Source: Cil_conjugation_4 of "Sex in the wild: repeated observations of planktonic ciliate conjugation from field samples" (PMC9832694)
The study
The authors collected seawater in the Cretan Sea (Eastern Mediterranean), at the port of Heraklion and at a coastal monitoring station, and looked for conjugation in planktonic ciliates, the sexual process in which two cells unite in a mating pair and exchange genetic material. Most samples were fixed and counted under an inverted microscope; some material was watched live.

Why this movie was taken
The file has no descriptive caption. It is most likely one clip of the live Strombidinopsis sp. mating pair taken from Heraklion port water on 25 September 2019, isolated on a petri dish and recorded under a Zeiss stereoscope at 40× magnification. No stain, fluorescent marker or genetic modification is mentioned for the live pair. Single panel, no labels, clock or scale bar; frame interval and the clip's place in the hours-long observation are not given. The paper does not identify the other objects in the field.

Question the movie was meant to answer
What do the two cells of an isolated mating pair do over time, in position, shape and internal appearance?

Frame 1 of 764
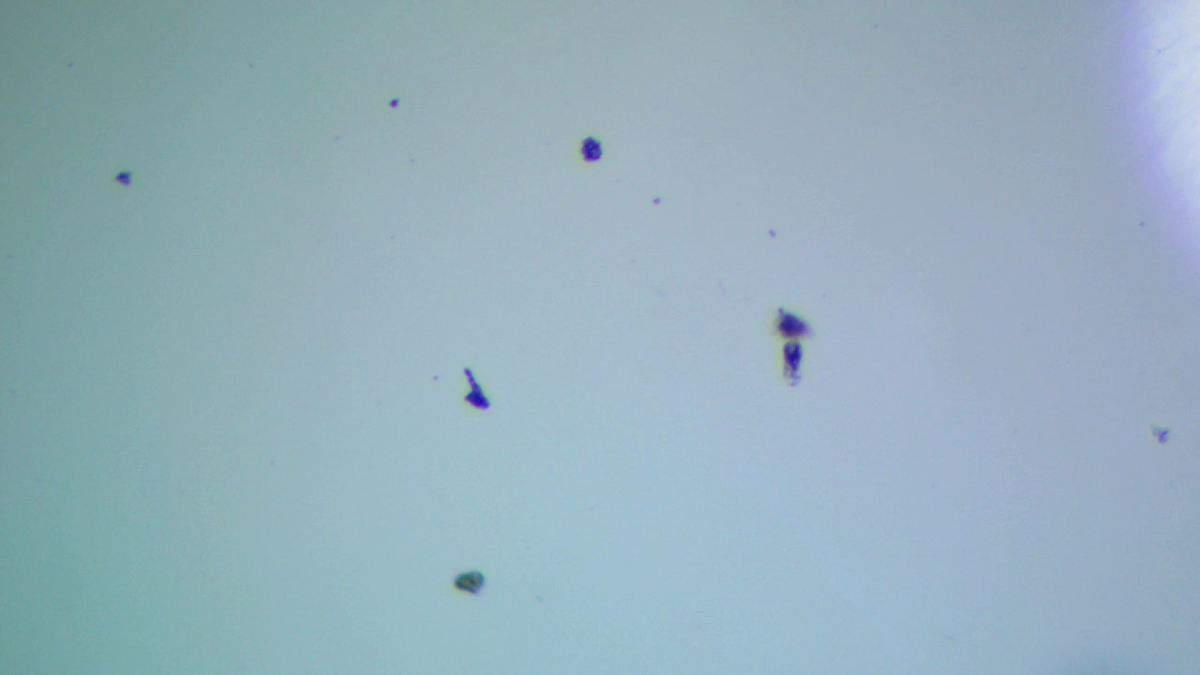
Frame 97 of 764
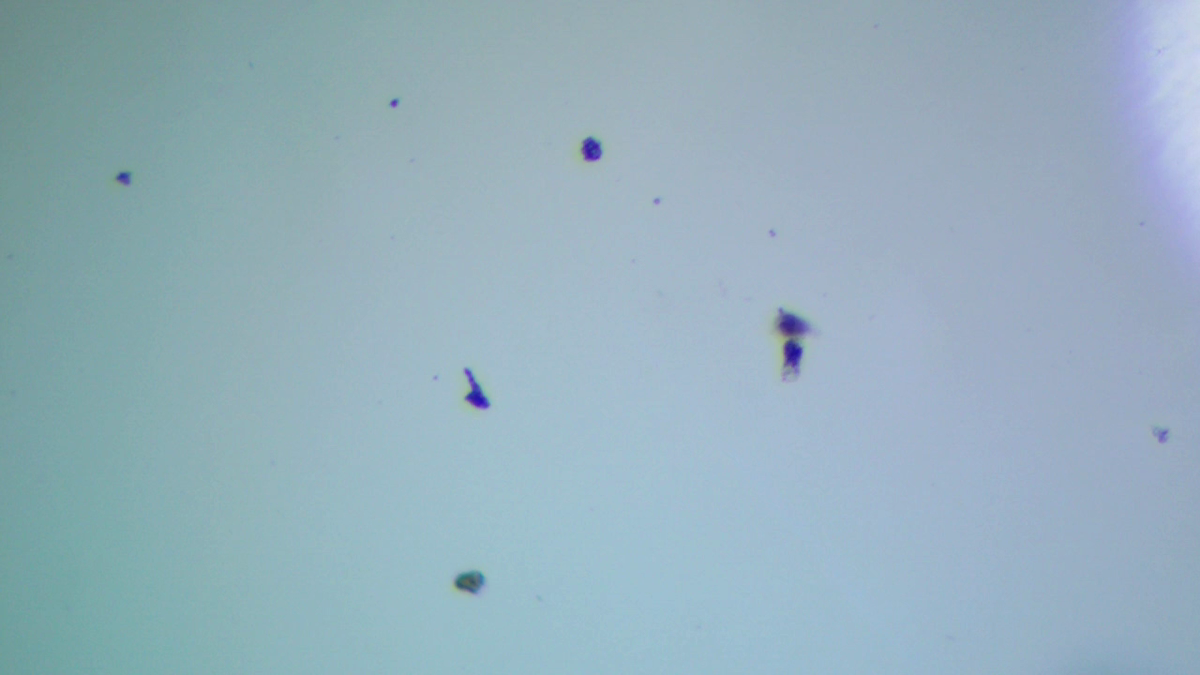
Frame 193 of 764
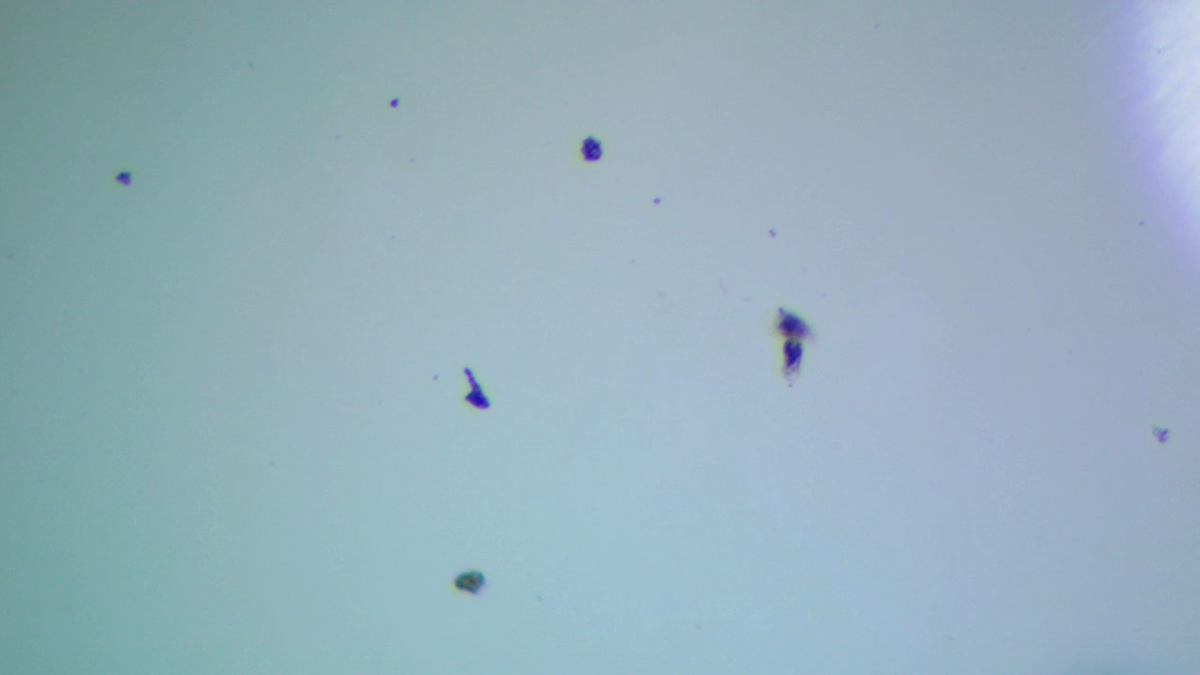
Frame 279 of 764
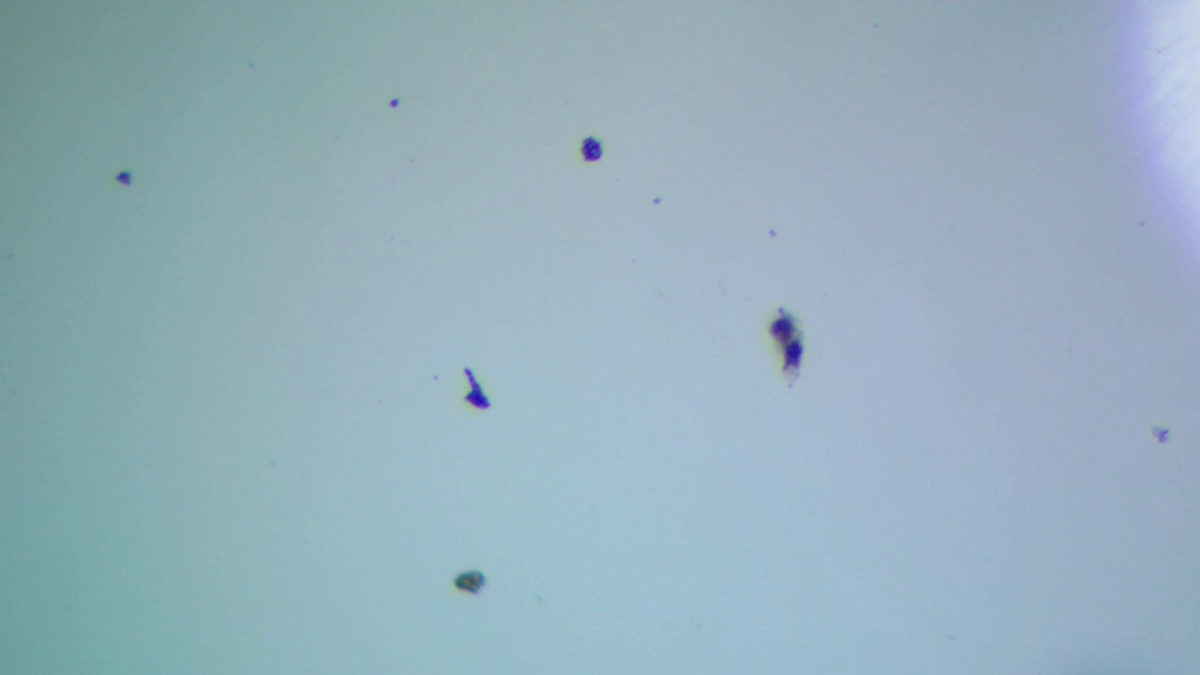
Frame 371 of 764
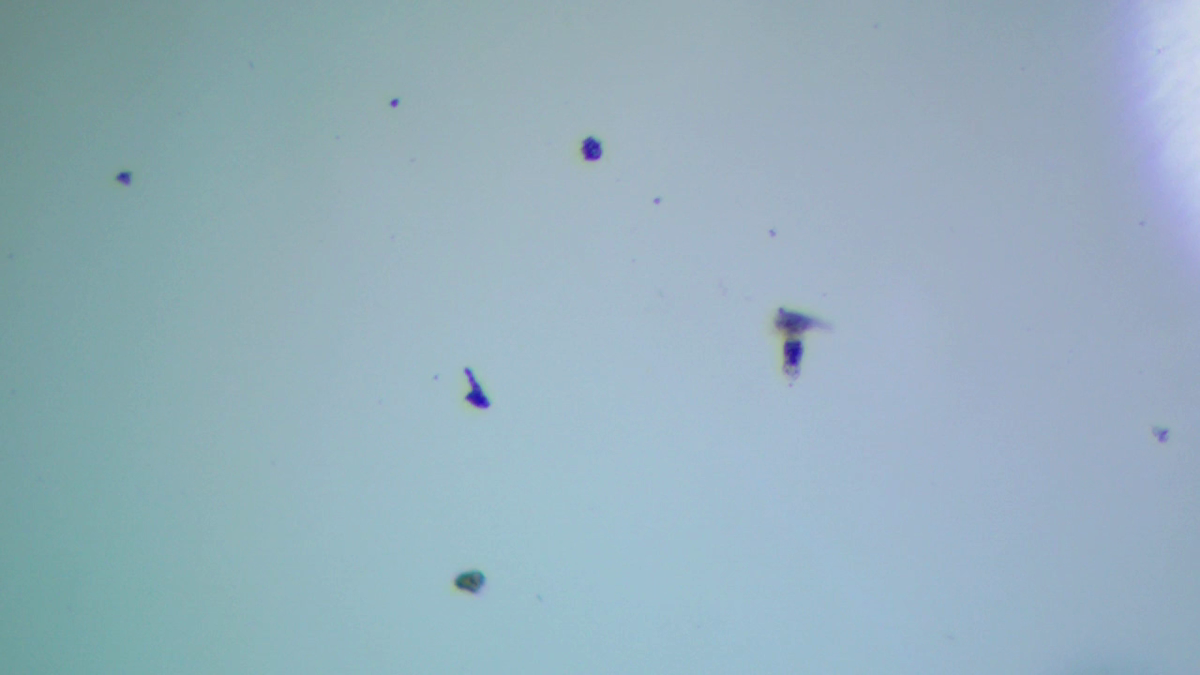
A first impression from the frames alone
One member of the supposed mating pair rolls steadily while the other does not turn with it. Seen: views of the elongated cell's dense contents and clear end return in the same order about every 115-120 frames, while its companion opens, folds and hovers on an irregular schedule. The roll keeps its rate in every companion posture. Established: conjugating ciliates generally share a fused area, which should resist repeated one-way turning. Inference: about four full turns without shared rotation suggest a loosened late-stage junction, a swivel-like mucus link, or two cells caught at one spot. This bears directly on whether the clip shows active conjugation. The main alternative is internal streaming that imitates rolling.

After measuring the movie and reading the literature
One mate's body contents turn; its partner only rocks
In one filmed pair of mating plankton cells, one cell, or everything inside it, made about three and a half turns about its long axis while its partner only rocked, and it went on turning after the partner swam away.

The test that matters most could not be run: at this magnification neither the ciliary rows nor the mating junction can be seen. What follows shows turning of one cell's contents, in one pair, and not a broken junction.

The elongated cell shows the same views about every 118 frames in both its dense body and its clear tail, and goes one way through about 3.4 turns in frames 1-421. In transmitted light a half-turned object should look like its own mirror image. This cell does, at 56-60 frames, in both halves of the period before separation (0.34-0.51), while upside-down controls fail. Particles trace sinusoids across the cell width. Debris scores nothing in 9 of 9 tests. Some motion does not fit a rigid body: a tail-tip particle lagged, and only 10 of 19 tail tracks were mainly sideways.

The partner is not still. In the first 250 frames it rocks at about 128-140 frames, enough to pass a simpler rotation score, and its timing is weakly related to the roll (p=0.04). But it has no mirrored half-turn view, and its taper rocks mainly on one side. Rocking, not turning, is the fair description, and some mechanical coupling remains possible. When the partner has gone, by frame 463, the elongated cell keeps turning at 104 frames per turn. A pale cap and knob at its wide end do not turn.

Does the surface turn? The tail outline says yes at its lower end in frames 1-249, but fails nearer the dense body and after separation. I put whole-cell rolling at 0.5 and turning of the contents alone at 0.35. Only under the first does a fused junction become unlikely, and even then debris stuck to the dish may be what holds the cells.

Earlier clips suggest, no more, that turning began late. Clip 3 shows it in the tail near its end, but an early window also scores. Clip 1 shows no sinusoidal tracks, though one dense-body window of four scores high. The clip order is assumed.

The paper reports attachment, organelle changes, separation after 5 hours and death, without turning; Fig. 1 and the still cannot show it. Nearest opened papers describe streaming in single Paramecium, rotation within cysts and Tetrahymena junctions. No report of one mate turning against the other was found in nine searches. A stuck ciliate that rolls, or one whose contents circulate as it fails, would be ordinary, hence moderate interest.

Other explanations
(a) Contents turn inside a still cortex (axial rotational streaming, perhaps in a damaged cell): 0.35. For: still flanks (under 0.6 px s.d. at y=60), tip lag, axial drift of blobs, later death under the lamp. Against: near-common rate, y=77 outline. Under this rival a fused junction is not contradicted. Ordinary in-plane circulation does not predict the half-turn mirror match.
(b) Turning inside a clear sheath or forming cyst: 0.08. For: rounded clear bag in clip 3; ciliates can rotate in cysts before excystment. Against: no second wall resolved; a particle bulges the outline at frames 97-121.
(c) Both cells turn together about a shared axis: 0.04. Against: no partner mirror match (0.17 at best against 0.34-0.51 in the cell), taper does not change sides each half turn. For: rocking near 128-140 frames in the first 250, and the weak timing relation.
(d) Drift, focus or codec effect: 0.03. Against: debris flat in 9 of 9, knob and tip spot fixed.
(e) Two cells stuck at one deposit, never conjugating: not separable from a spent junction in this clip.

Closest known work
Nearest: PMC9832694 (opened): the same pair, with organelle changes and separation; what is left as new is that much of the visible change is periodic turning about the long axis, not shared by the partner.
PMC2131778 (opened in passages): rotational cytoplasmic streaming in Paramecium bursaria; nearest mechanism for rival (a), not in a pair.
PMC8891572 (opened in passages): active rotation of ciliates inside cysts before excystment; no pair.
PMC12029339 (opened in passages): Tetrahymena loose pairs across a gap of about 50 nm, tight pairs held by hundreds of fusions; no turning of one mate in those passages.
PMC3519685 (opened in passages): Tetrahymena junction disappears at the exconjugant stage, and ZFR1-knockout pairs separate early; no rotation in those passages.
Nine searches found no report of one mate rolling relative to the other. Older and non-open papers could not be searched.

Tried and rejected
Misplaced ROI. In-plane circulation. Static-debris artefact. Automatic knob position across clips failed by locking on the partner, and debris centroids returned nan; only by-eye placement is used. Antisymmetric score as a test of turning by itself: rejected, since the rocking partner passes it in frames 1-250. Outline as proof of surface rolling: downgraded after surrogates. Turn count after separation by phase: not monotonic, not used. Clip 3 mirror test without removal of bobbing. Statement in the first draft of 'minutes or seconds' before parting: withdrawn, frame rate unknown.

